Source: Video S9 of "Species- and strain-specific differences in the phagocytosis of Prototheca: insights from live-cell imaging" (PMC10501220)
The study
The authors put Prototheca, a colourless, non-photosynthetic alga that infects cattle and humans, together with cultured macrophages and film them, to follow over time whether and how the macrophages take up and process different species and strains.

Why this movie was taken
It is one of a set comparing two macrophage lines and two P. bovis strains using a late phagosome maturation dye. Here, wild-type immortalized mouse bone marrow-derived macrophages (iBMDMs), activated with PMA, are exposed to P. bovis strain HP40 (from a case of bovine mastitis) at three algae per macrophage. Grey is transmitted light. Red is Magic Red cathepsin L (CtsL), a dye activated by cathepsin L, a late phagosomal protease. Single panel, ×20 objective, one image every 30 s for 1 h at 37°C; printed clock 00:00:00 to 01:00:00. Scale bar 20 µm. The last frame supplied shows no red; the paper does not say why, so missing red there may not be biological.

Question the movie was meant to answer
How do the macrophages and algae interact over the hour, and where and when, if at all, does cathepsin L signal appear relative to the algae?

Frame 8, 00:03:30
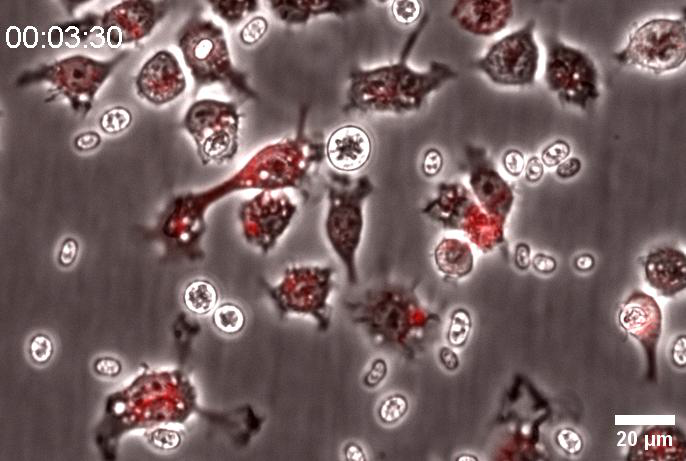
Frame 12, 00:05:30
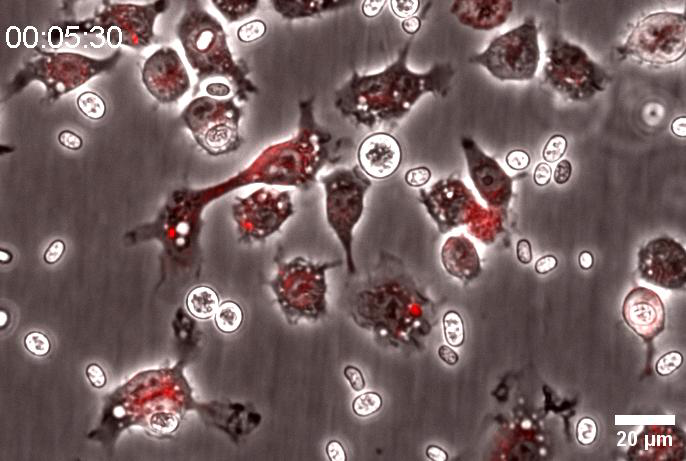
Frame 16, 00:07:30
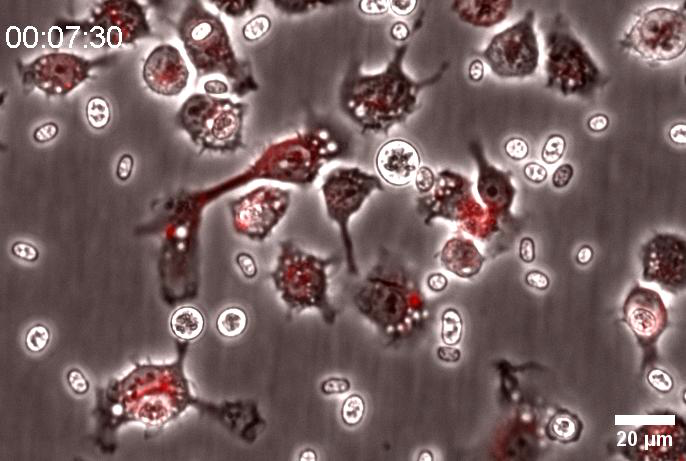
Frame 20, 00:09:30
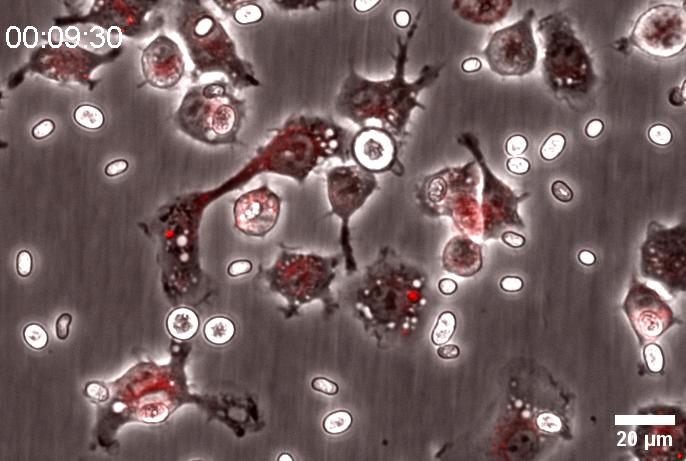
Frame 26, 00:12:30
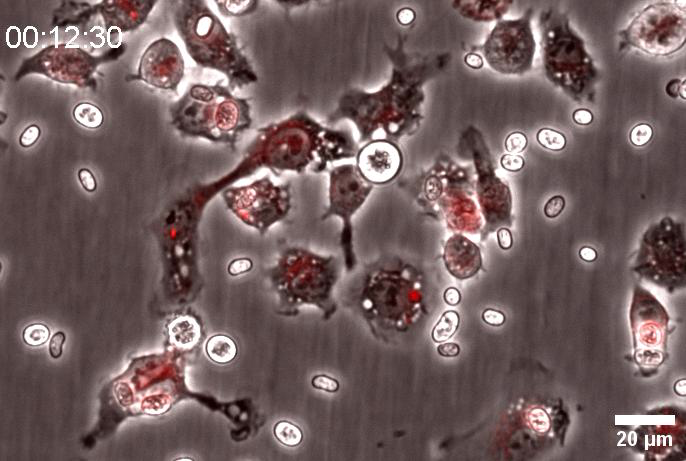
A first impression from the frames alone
A macrophage briefly rounds, loses its spikes and loses its compact protease patch after one alga lands and is taken in, then recovers all three. Seen: at 00:06:30 the cell is spiky, with a bright alga on it and a compact cathepsin L patch. From about 00:07:30 to 00:10:00 it is smooth, round and paler, and the label is diffuse. By 00:12:00-00:12:30 the spikes and a compact patch are back, with the alga inside. The notes cover the capture but not this excursion. Established: phagocytosis uses actin and surface membrane. Inference: the cell may spend its surface folds and actin on the cup, while the lysosome cluster scatters and then regroups beside the new phagosome. The main alternative is that the rounded cell lifts the patch out of focus.

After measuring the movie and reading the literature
Macrophage briefly rounds up while swallowing an alga
One macrophage pulled in its spikes and became a smooth, pale ball for about three minutes while taking in an alga, then spread again; the apparent loss of its bright enzyme patch cannot be told apart from blurring and image brightness.

What cannot be tested comes first: there is no z-stack, separate red channel or membrane marker, so neither lysosome scattering nor use of surface folds can be shown here. The full sequence is seen in 1 of 8 feeding cells viewed closely.

A spiky macrophage beneath the elongated cell receives an alga at about 05:30-06:30. By 08:00 it is smooth, pale and round with the alga apparently inside; from about 11:00 spikes return. Outline roughness falls from 1.2-1.5 to 0.6-0.9 pixels, circularity rises to 0.82-0.85, and grey rises from 111 to about 138, reversing by frames 25-27. Projected area also falls, but equally low values occur at frames 11 and 25, so it is weak evidence. The cell smooths mildly again at frames 36-40. The unfed neighbour stays dark and spiky at the time, so the excursion is a real shape change of one cell.

The red part is weaker than it looks. The field refocuses sharply at frame 17. Fading of the patch over frames 12-16 is shared with two other cells, so it is drift. At frame 17 those patches sharpen while the focal one falls from 104 to 62: something specific to this cell is added. But red is overlaid on grey and saturates, and grey at the patch region is 161-230. The residual maximum stays near the old site in most frames, frame 19 excepted, and the patch returns there. Measured red falls rather than redistributes. Against masking, a pasted patch would rarely be hidden at random positions. I infer a domed cell with its patch blurred and masked; real dispersal is not excluded.

It is not a general cost of eating. Two of 8 feeding cells partly resemble it; five keep their form. One of those shows a brief dip in its own patch during uptake, 166 to 106, then 133-137, which focus drift could cause. Two S10 cells without algae begin smooth and pale and regain spikes, so that look is not specific to phagocytosis; the rate in unfed cells was not counted.

The paper plots uptake and dye timing, not shape, in the figures and passages examined (Fig. S2 only partly readable). Surface wrinkles as a membrane reserve in phagocytosis are already published. What remains is one reversible example of known phagocyte shape change, mechanism untested.

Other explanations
The first, third and fourth compete with the best account; the second can act together with it.
1. Lysosomes scatter, then regroup by the phagosome. About 15%. For: cell-specific peak drop at f17; saturation alone insufficient; the right-hand patch also dips during its own uptake, 166 at f33 to 106 at f38, then 133-137, though focus drift can do this. Against: residual and returned patch lie near the old site; measured red falls rather than redistributes.
2. Surface folds are used up by the cup (contributing, about 25%). For: spikes vanish around enclosure and return in minutes; published precedent. Against: 5 of 8 closely viewed feeding cells show no such whole-cell smoothing. Untested: no membrane measurement.
3. Pure focus artefact. About 5%. For: it coincides with the f16/17 step. Against: the adjacent unfed cell stays dark and spiky; at f9 the cell paled but kept spikes and patch.
4. Spontaneous rounding unrelated to uptake. About 15%. For: two S10 cells without algae start smooth, pale and diffuse and regain spikes within about 10 frames; a round cell without visible alga sits in S9; the focal cell smooths mildly again at f36-40. Against: no unfed spiky cell was seen to round and recover, but this was not systematically counted.

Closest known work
Nearest opened: PMC5575107 (by keyword): live neutrophils change surface topography during phagocytosis and spreading, with wrinkles as membrane reservoir; it cites an SEM study linking loss of macrophage wrinkles to phagocytosis. Same: surface folds lost around uptake. Differs: neutrophils, FRAP; no lysosome readout or reversible whole-cell rounding in the passages read. Left as new: only one reversible example in a macrophage with P. bovis, mechanism untested.
PMC7948798 (opened by keyword): 3D imaging of cup and sinking phagocytosis by spread or spherical macrophages; no reversible rounding in passages read.
PMC6978423, PMC7360967 (abstracts only): lysosomes contribute membrane or Ca2+ during phagocytosis; no scattering and regrouping in the abstracts.
PMC6471475, PMC8371123 (abstracts only): shape change and membrane reservoirs.

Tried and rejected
Pure focus change as sole cause: rejected. Saturation as sole cause of patch loss: insufficient at most random positions, though the actual site is among the brightest. A general rule for uptake: rejected, 1 of 8 full and 2 of 8 partial. Loss of projected area as firm evidence: dropped, since two frames outside the event are as low. Fixed box for the right-hand patch lost it after f10; replaced by tracking. Not done: systematic rate of rounding in unfed cells; frame-by-frame search of S5, S6 and S7.

